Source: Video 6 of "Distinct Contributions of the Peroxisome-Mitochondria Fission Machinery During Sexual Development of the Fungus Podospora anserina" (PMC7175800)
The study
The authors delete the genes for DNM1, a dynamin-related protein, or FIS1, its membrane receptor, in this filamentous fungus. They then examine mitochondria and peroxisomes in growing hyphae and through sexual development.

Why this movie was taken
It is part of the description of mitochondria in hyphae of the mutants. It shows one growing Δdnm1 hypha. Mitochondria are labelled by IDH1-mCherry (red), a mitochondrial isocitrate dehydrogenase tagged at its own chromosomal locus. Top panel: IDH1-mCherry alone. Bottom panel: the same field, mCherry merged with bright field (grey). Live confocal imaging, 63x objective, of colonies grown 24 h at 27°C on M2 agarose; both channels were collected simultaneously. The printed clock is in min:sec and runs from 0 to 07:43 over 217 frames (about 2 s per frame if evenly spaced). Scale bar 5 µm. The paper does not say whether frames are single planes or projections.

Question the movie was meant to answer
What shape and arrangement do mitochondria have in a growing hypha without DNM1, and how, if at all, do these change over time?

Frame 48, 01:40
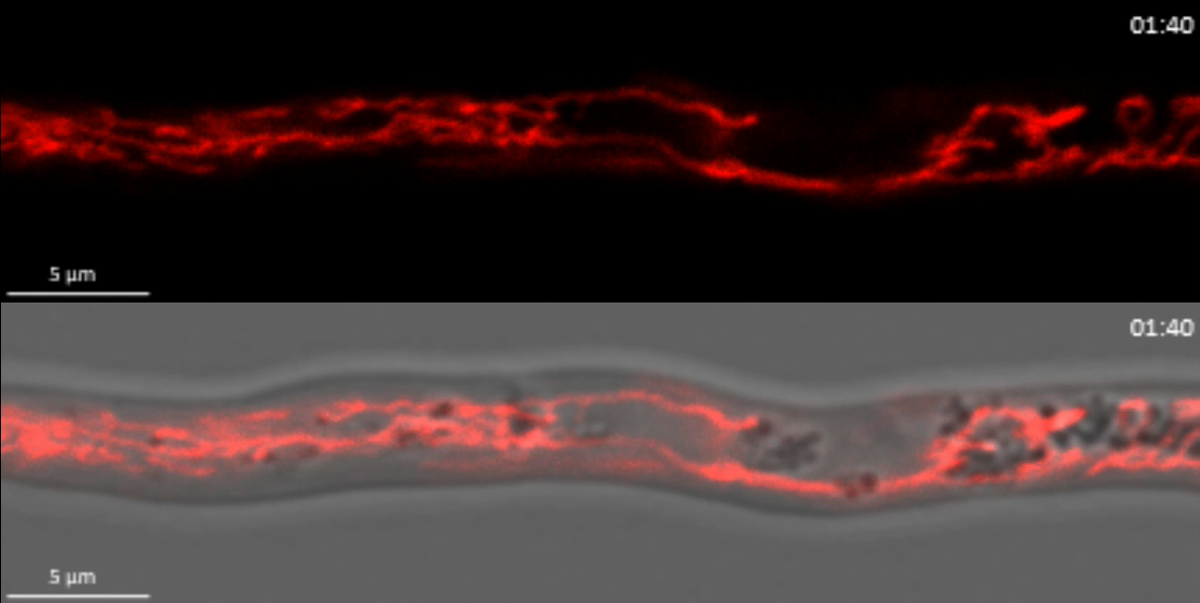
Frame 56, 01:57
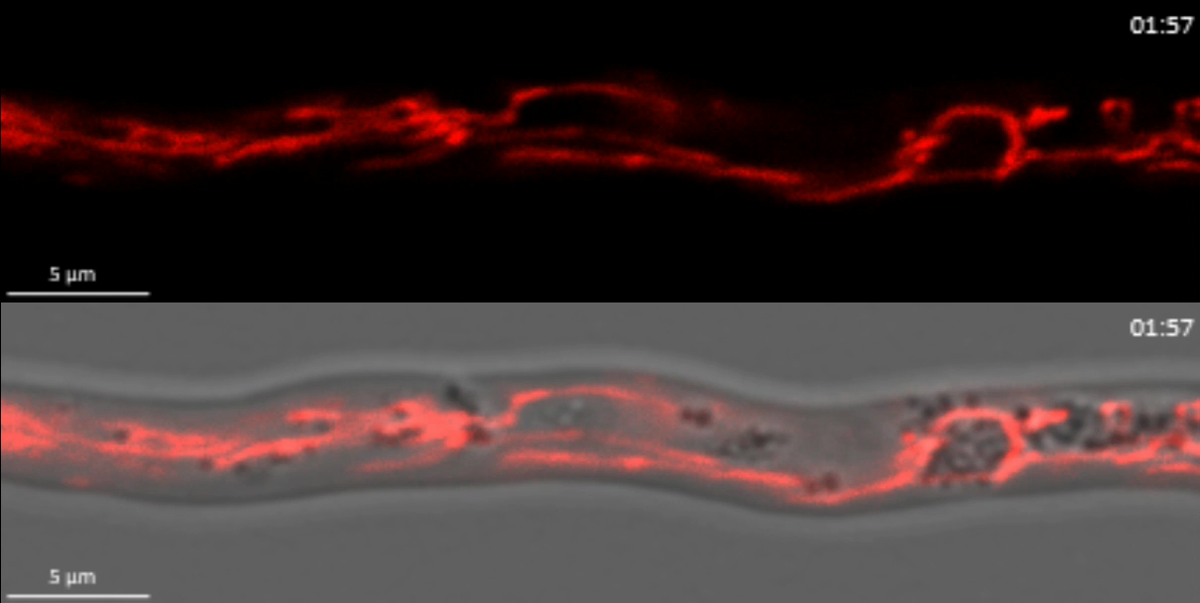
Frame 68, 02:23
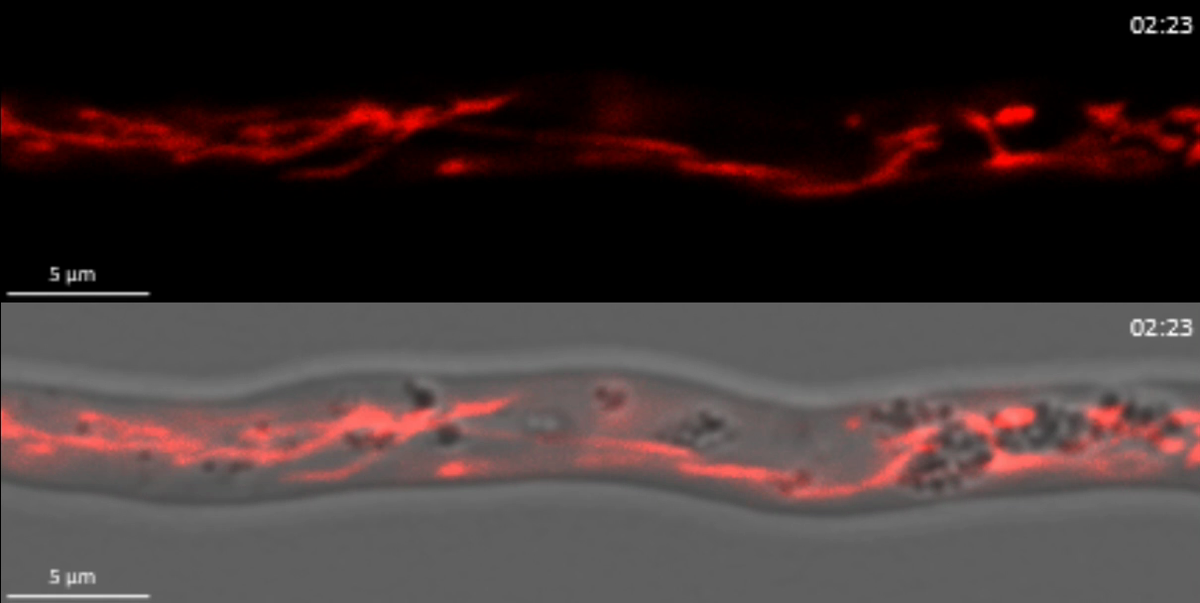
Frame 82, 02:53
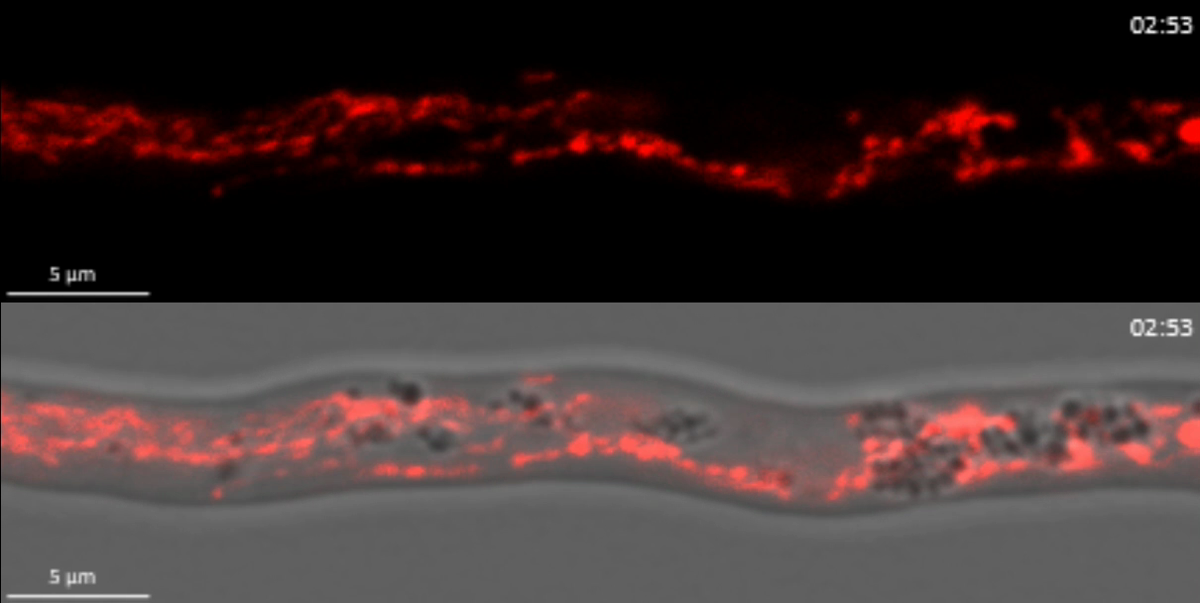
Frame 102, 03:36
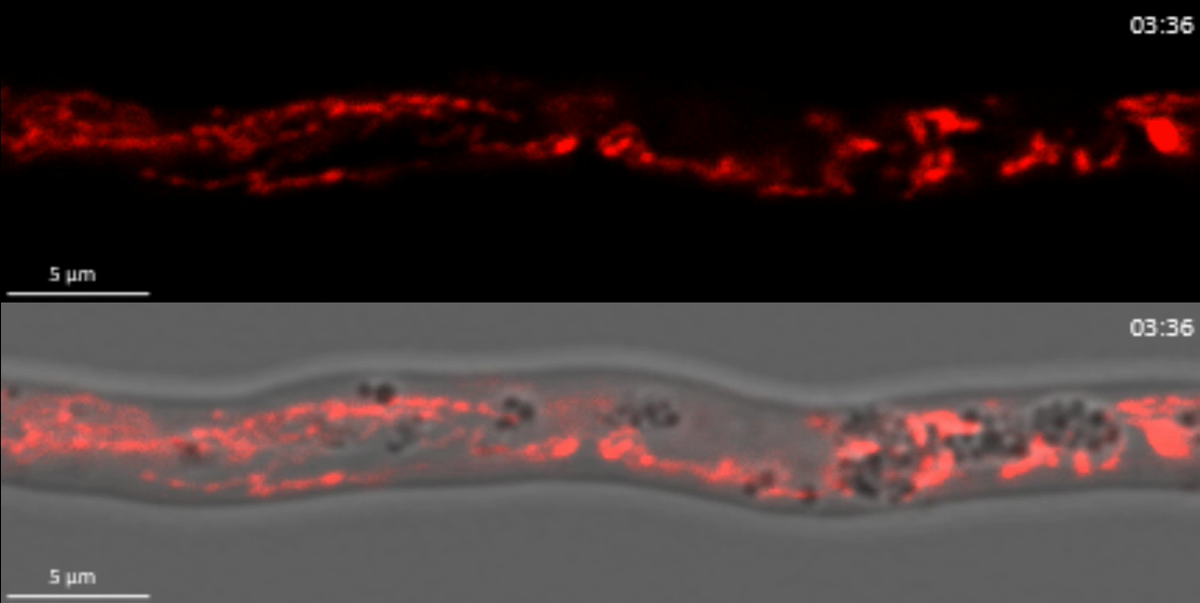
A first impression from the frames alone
Hypha-wide mitochondrial beading that reverses within seconds and repeats without DNM1. Seen: around 02:34 most tubules become rows of swellings. By 02:38 they are long and smooth again, and by 02:47-02:53 they are beaded once more, while wall and granule focus in bright field do not change in step. Known: dynamin-deficient Aspergillus mitochondria constrict transiently, and fission-deficient human cells show light-induced pearling. Inference: a trigger shared over tens of micrometres (calcium, redox, membrane potential, osmotic or light stress) acts on tubules that stay continuous. Complete scission and refusion of every piece in about 4 s is unlikely. This suggests that constriction does not need the dynamin and that DNM1 may normally act on sites already constricted.

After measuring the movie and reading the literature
Mitochondria bead and smooth together within seconds
In the one imaged fungal hypha that lacks the mitochondrial division protein DNM1, mitochondrial tubes across a field of about 38 micrometres turned into strings of beads and back together, in three pulses within about half a minute, then stayed lumpy; the cause is untested and may be stress from the imaging light.

What is missing comes first. There is one delta-dnm1 mitochondrial hypha, no laser-dose series, no calcium or potential reporter, no z-stack and no bleaching test. Cause, link to DNM1 and tubule continuity are therefore untested.

What is seen: for about two minutes the hypha holds long smooth tubules. Then the visible network beads at frames 71-73, smooths by 75-77, beads at 78-82, smooths at 83, beads briefly at 86, and from about frame 90 stays lumpy while large spheres enter from behind. A curvature-based bead index follows the eye: about 0.10 before, peaks 0.188, 0.179 and 0.168, troughs 0.108, 0.137 and 0.124. Of eight segments over 38 um, eight rise in pulses 1 and 2 and seven in pulse 3; only pulse 1 returns fully to baseline.

Artefact is unlikely but not excluded. Total red does not step, saturation is negligible and the wall stays in place. However, wall sharpness dips slightly during the first two beaded episodes, and my spot control failed. A small focus change does not readily make discrete bright beads along the same path.

The same index finds pulses in 0 of 3 other movies, one wild-type and two delta-fis1. Since delta-fis1 also blocks division, this argues against a general result of blocked fission, and unknown doses prevent tying the pulses to DNM1.

The best account is reversible pearling from a cell-wide stress signal. Aspergillus lacking DnmA does this after peroxide, with calcium required. Fission-depleted human fibroblasts do it within seconds of laser scanning and recover when light stops. Late onset and a lasting beaded end fit light stress; relaxation while scanning continues, and the quiet companion movies, fit it less well.

A mechanical rival, beading when tip-ward flow pauses, fits pulse 1 only; pulse 2 forms during forward flow in the strand window, and the whole-movie correlation is not significant.

The paper already reports constricted mitochondrial chains in both mutants, compares them with CoMIC, and concludes that scission, not initial constriction, needs DNM1 and FIS1. I opened Figure 1 and Supplementary Figure 5, which are stills without pulses; Supplementary Figure 4 remains unopened. I found no mention of synchrony or second-scale reversal of mitochondria.

So the event is real, and its synchronous, pulsed form is what is left as new, in one hypha, of a known kind. Repeated delta-dnm1, delta-fis1 and wild-type hyphae at graded laser dose would decide.

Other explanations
(1) Developmental change with hyphal age or arrival of granules and spherical mitochondria from behind: fits the lasting state, not second-scale reversal; about 14%. (2) Mechanical slackening when tip-ward flow pauses, about 10%. For: mean flow -3.65 px/frame in smooth f64-69, -0.54 in beaded f70-73, -2.19 in smooth f74-77, -1.41 in beaded f78-82. Against: only 1 of 3 pulses (the first) clearly begins at a pause; at f78-80, as pulse 2 forms, strand-window flow is forward (-8.7, -4.5, -1.9); smooth f87-89 has slow flow (-1.36); after f95 lasting beading coexists with normal flow (-2.54). Circular-shift p for six tests: raw 0.043, 0.030, 0.25; high-passed 0.022, 0.061, 0.111; uncorrected. (3) Focus or motion artefact, about 8%: wall sharpness dips slightly with beading and the spot control failed; against it, total red has no step and the same strand changes from smooth to discrete beads in neighbouring frames. (4) Full fission and refusion of all tubules, about 4%: no DNM1 and very fast, but continuity was not tested. Remainder unknown.

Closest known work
Nearest, PMC9410301 (opened by passages): Aspergillus nidulans delta-dnmA/delta-fisA; isolated spontaneous reversible constrictions (14-16% of untreated tips), widespread after H2O2 (79-81%), reversible within minutes, calcium-dependent. Same: fungus without the dynamin, filament-globule-filament. Differs: widespread beading there followed added H2O2. Left as new: three synchronous, second-scale pulses without an added agent, in 1 hypha. PMC11853634 (opened by passages): Drp1-depleted fibroblasts pearl within seconds under laser scanning, reversing when light stops; differs in cell type, red dyes, and persistence during exposure. PMC13627768 (opened by passages): review; calcium-triggered pearling in seconds independent of fission machinery (citing Landoni et al. 2026). PMC5472732 (abstract only): CoMIC in neurons, spontaneous and repetitive, potentiated by Drp1 inhibition. PMC12215465 (abstract only): stable yeast constrictions that need Dnm1; a contrast.

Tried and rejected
Laplacian sharpness: weak, 1.83 to 2.08 at pulse 1, replaced by the Hessian bead index. Phase correlation for wall motion gave 2-4 px jumps that the direct wall-edge trace does not show; discarded. Spot-width focus control failed, tracker jumped objects. Flow-beading link: 3 of 6 uncorrected tests below 0.05, clear at 1 of 3 pulses, contradicted at pulse 2 and f87-89; dropped from the novel case. Wave from the strand: bins at 19-29 um lead by about one frame in pulse 1, but the rear bin also rises at f70; too under-sampled to claim. My earlier statement that wall sharpness does not track beading was too strong and is corrected. Video_3 too coarse to score. Ten searches reached no report of synchronous pulses in a fungus (38 are those used; seven in all).

